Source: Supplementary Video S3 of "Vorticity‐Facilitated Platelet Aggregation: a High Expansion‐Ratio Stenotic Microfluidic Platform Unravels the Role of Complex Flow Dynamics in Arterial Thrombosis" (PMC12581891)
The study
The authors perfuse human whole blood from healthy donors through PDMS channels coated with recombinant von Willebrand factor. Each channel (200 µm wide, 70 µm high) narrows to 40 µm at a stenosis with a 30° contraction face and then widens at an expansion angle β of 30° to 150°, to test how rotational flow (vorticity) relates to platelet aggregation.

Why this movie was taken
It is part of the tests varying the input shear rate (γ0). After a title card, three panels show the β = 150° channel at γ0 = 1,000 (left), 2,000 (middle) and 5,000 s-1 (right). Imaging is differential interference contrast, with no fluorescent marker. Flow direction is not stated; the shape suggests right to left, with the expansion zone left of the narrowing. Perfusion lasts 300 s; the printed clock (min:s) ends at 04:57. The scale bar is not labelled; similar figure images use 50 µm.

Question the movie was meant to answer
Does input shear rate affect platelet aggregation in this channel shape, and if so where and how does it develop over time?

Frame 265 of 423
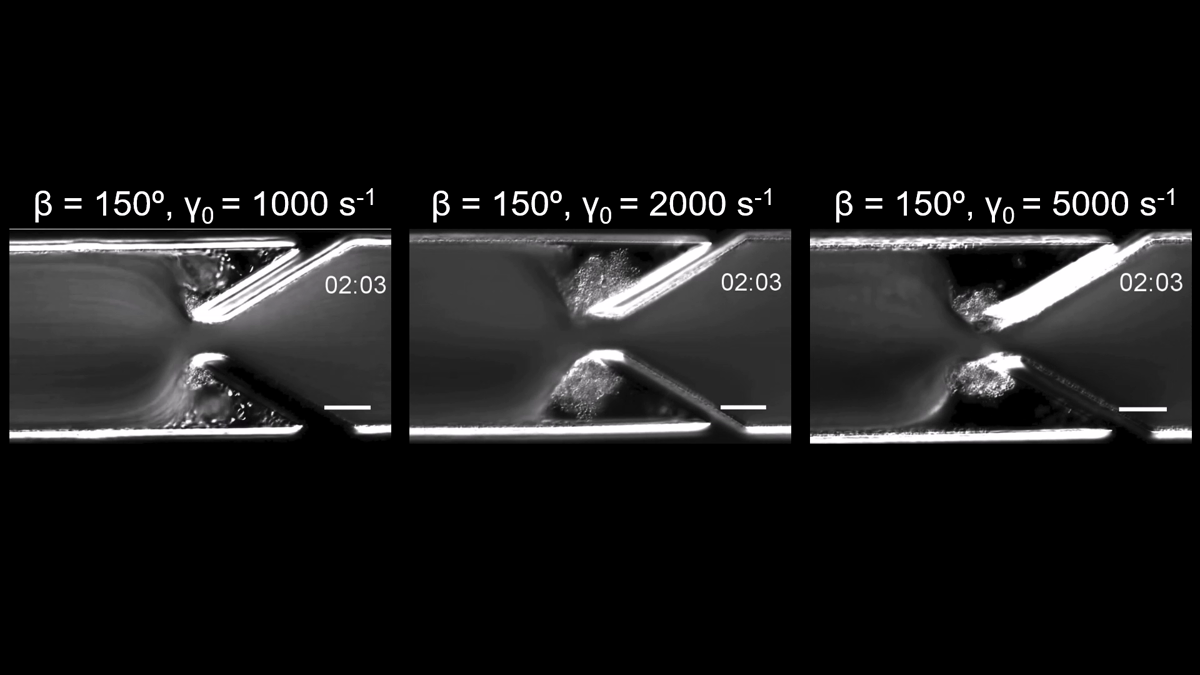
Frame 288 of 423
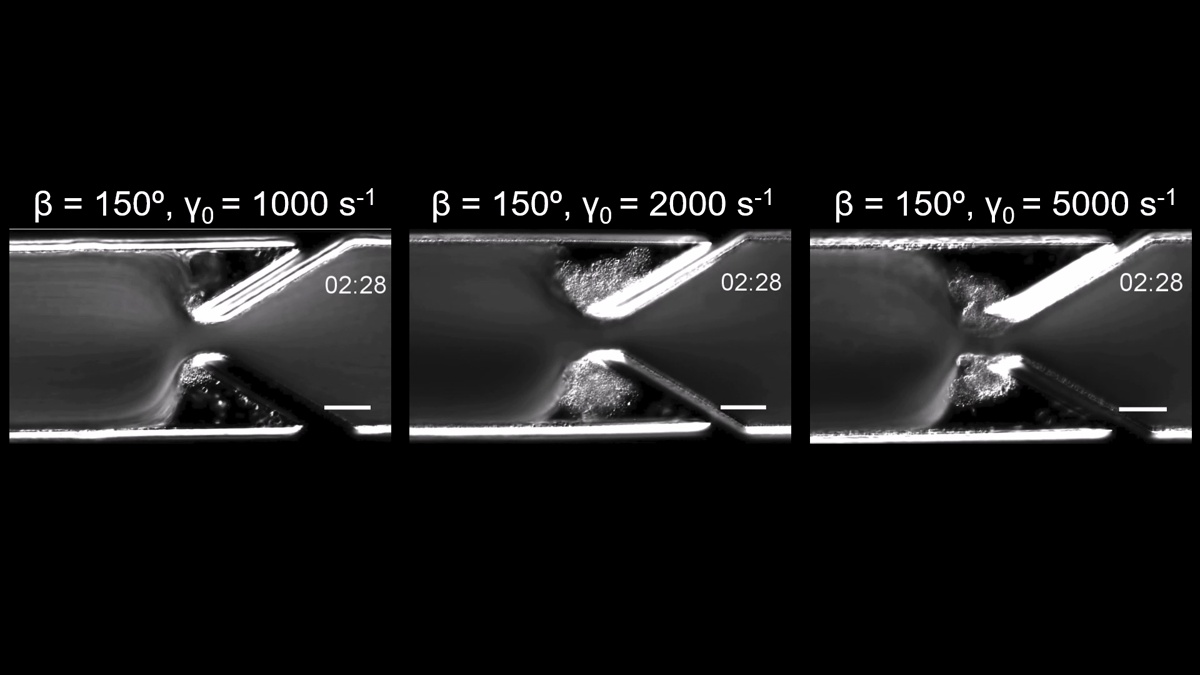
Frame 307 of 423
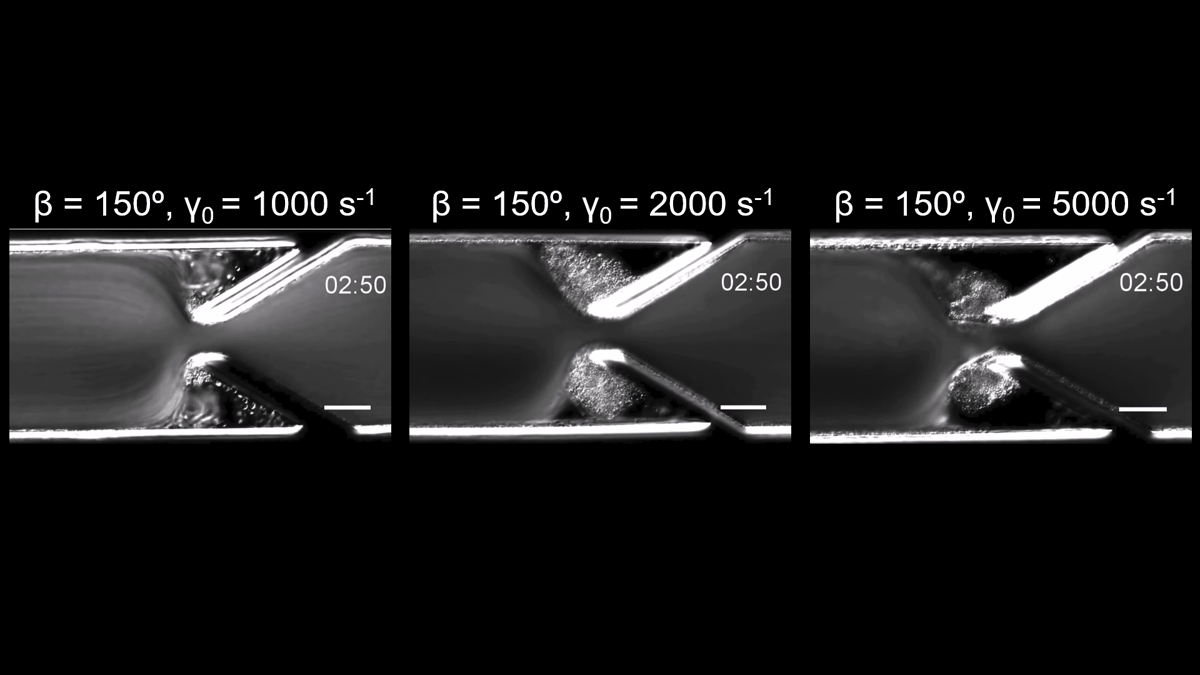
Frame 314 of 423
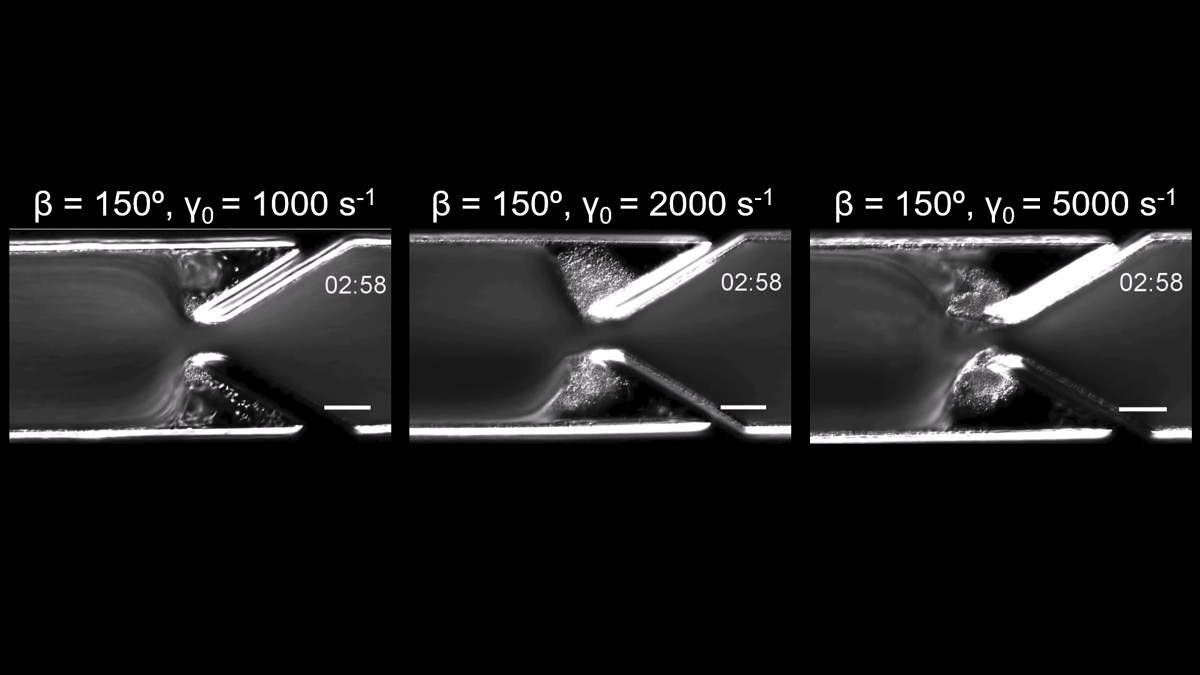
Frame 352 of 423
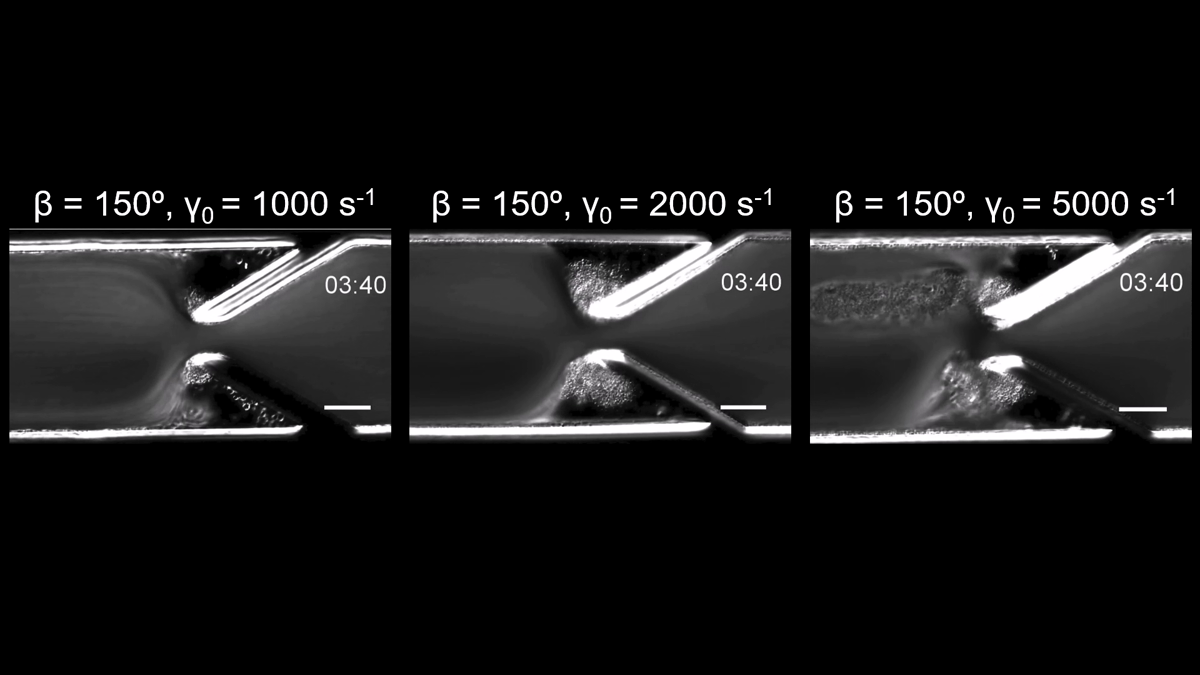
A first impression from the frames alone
Aggregates at the two shear rates look and fail like different materials: grains scattering versus strands and chunks. Seen: the 2,000 s-1 masses are fairly uniform fields of fine, separate grains and shrink partly by grains scattering on the sheltered side (notes 18-19, frame 385). The 5,000 s-1 masses are coarser, with sharper contours, and change through tails, lobes and a detached strand that stays in one piece (frames 325-373). The 2,000 s-1 mass also lost larger pieces at 00:37 and 02:55, so the split is not absolute. Inference: higher shear may build aggregates with more long VWF or stronger platelet-platelet links that stretch before breaking, while 2,000 s-1 aggregates stay weakly and reversibly bonded. Focus and illumination differ between runs.

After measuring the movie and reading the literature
Platelet clumps may hold stiller at higher flow
In the only channel filmed at the fastest blood flow, the centres of both platelet clumps kept their grain pattern from second to second better than most clumps at a slower flow (6 of 30 slower-flow measurements reached the same range), but strands and chunk losses occur at both flows, so the idea of two different materials is not supported.

The deciding tests could not be run: there is only one channel at 5,000 s-1, the file listed as Video 4 matches this movie in 6 of 6 frames compared, focus and wall distance are not matched, and nothing was stained at 5,000 s-1.

The first reader saw fine, crumbling platelet masses at 2,000 s-1 and coarse, stringy ones at 5,000 s-1. Part of this is visible. At 2,000 s-1 grains loosen from the sheltered underside, above a reopened vortex. At 5,000 s-1 compact, sharp-edged masses later grow a wall tail, lose it and extend a new strand.

As a rule about shear rate, the split fails. A tail, strand or bulk loss appears in 3 of 3 channels at 2,000 s-1: the main lower mass, a long-lived strand in the 90-degree channel, and loss of most of a mass within about five seconds in another 150-degree channel. Position in the jet or vortex is a likelier reason, but that is inference.

The texture difference is also weak. Early 5,000 boxes look coarser, yet about 10% of their pixels are saturated and slight blur doubles the measured grain scale. In smaller cores the ranges overlap.

One difference partly survives. Correlation of the grain pattern one frame apart is at least 0.89 in 12 of 12 windows from two cores at 5,000 s-1, and in 6 of 30 windows from five masses at 2,000 s-1, five of those six from one mass. A static wall gave 0.84-0.99 and moving cells 0.26-0.71. Several results count against a general claim. Eight frames apart the ranges overlap widely. Farther from the tip, the late 5,000 upper mass gives 0.74 and the strand 0.68, no better than 2,000 s-1. Maps including wall put the second 2,000 channel close to 5,000. So the statement is limited to cores near the tip in one channel, and run-to-run or placement differences could explain it.

The molecular cause is untested. The paper stained VWF and integrin only at 2,000 s-1, with no PAC-1 signal. Its Figure 3 draws a tailed mass at 5,000 s-1 but plots area only. The nearest paper opened, PMC13453558, already links higher shear to stiffer clots and to unstable aggregates before fibrin. What remains is a tentative sign of settled cores at higher flow. Replicate 5,000 s-1 channels with matched cores, then a late switch to a common shear rate, would decide it.

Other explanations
1) Run-to-run or placement difference (donor, channel, focus, glare, distance of the measured core from the static wall) explains the persistence gap. For: two 2,000 s-1 beta=150 channels differ almost as much (upper masses 0.57-0.89 and 0.83-0.94); correlation falls away from the wall in the maps and in the late 5,000 upper mass (0.74); blur mimics coarse grain. Against: both 5,000 cores stay high in 12 of 12 windows, most without saturation. Probability 0.35.
2) Shear builds a different material, with more long VWF or stronger integrin links. For: persistence gap; another study finds clots formed at 3,500 s-1 stiffer than at 300 s-1. Against: strands or bulk loss in 3 of 3 channels at 2,000; grain scale overlaps; strand and outer mass at 5,000 are as mobile as at 2,000. The paper's VWF and integrin stains were only at 2,000 s-1, with no PAC-1 signal. Probability 0.12.
3) Repeated frames or compression fake the stillness. For: duplicates exist. Against: at most one duplicate per 5,000 window, and duplicates removed. Probability 0.03.

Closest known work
Nearest, opened by passages: PMC13453558, whole-blood clots at 300, 1,000 and 3,500 s-1. Same: larger platelet aggregates and shear-dependent mechanics; before fibrin, aggregates at 3,500 rearrange and partly detach (6 of 16 clots, none at lower shear). Differs: indentation stiffness of clots with fibrin; no grain-motion measure; instability only at the highest shear, whereas here lower-shear masses churn and break too. Left as new: only a tentative label-free sign that cores near the tip hold their pattern better in one 5,000 s-1 channel.
Abstract openings only, not opened: PMC11106319 (shear-built clots stronger than coagulation clots); PMC12687593 (simulated reversible VWF-platelet aggregates); PMC7818454 (shear rate and aggregate size); PMC7596481 (growth and shrinkage of occlusive thrombi above 3,000 s-1).

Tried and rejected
Automatic texture masks took in fluid and wall edges and were dropped. Early 5,000 boxes were partly saturated, so smaller cores were measured; those cores were placed by eye and not matched for wall distance. Correlation maps include static wall pixels, so their numbers are weak evidence. 'Video 4' is the same movie in every frame compared. No loss-event sizes were measured. No micrometre grain size is claimed, because the movie scale bar is unlabelled.

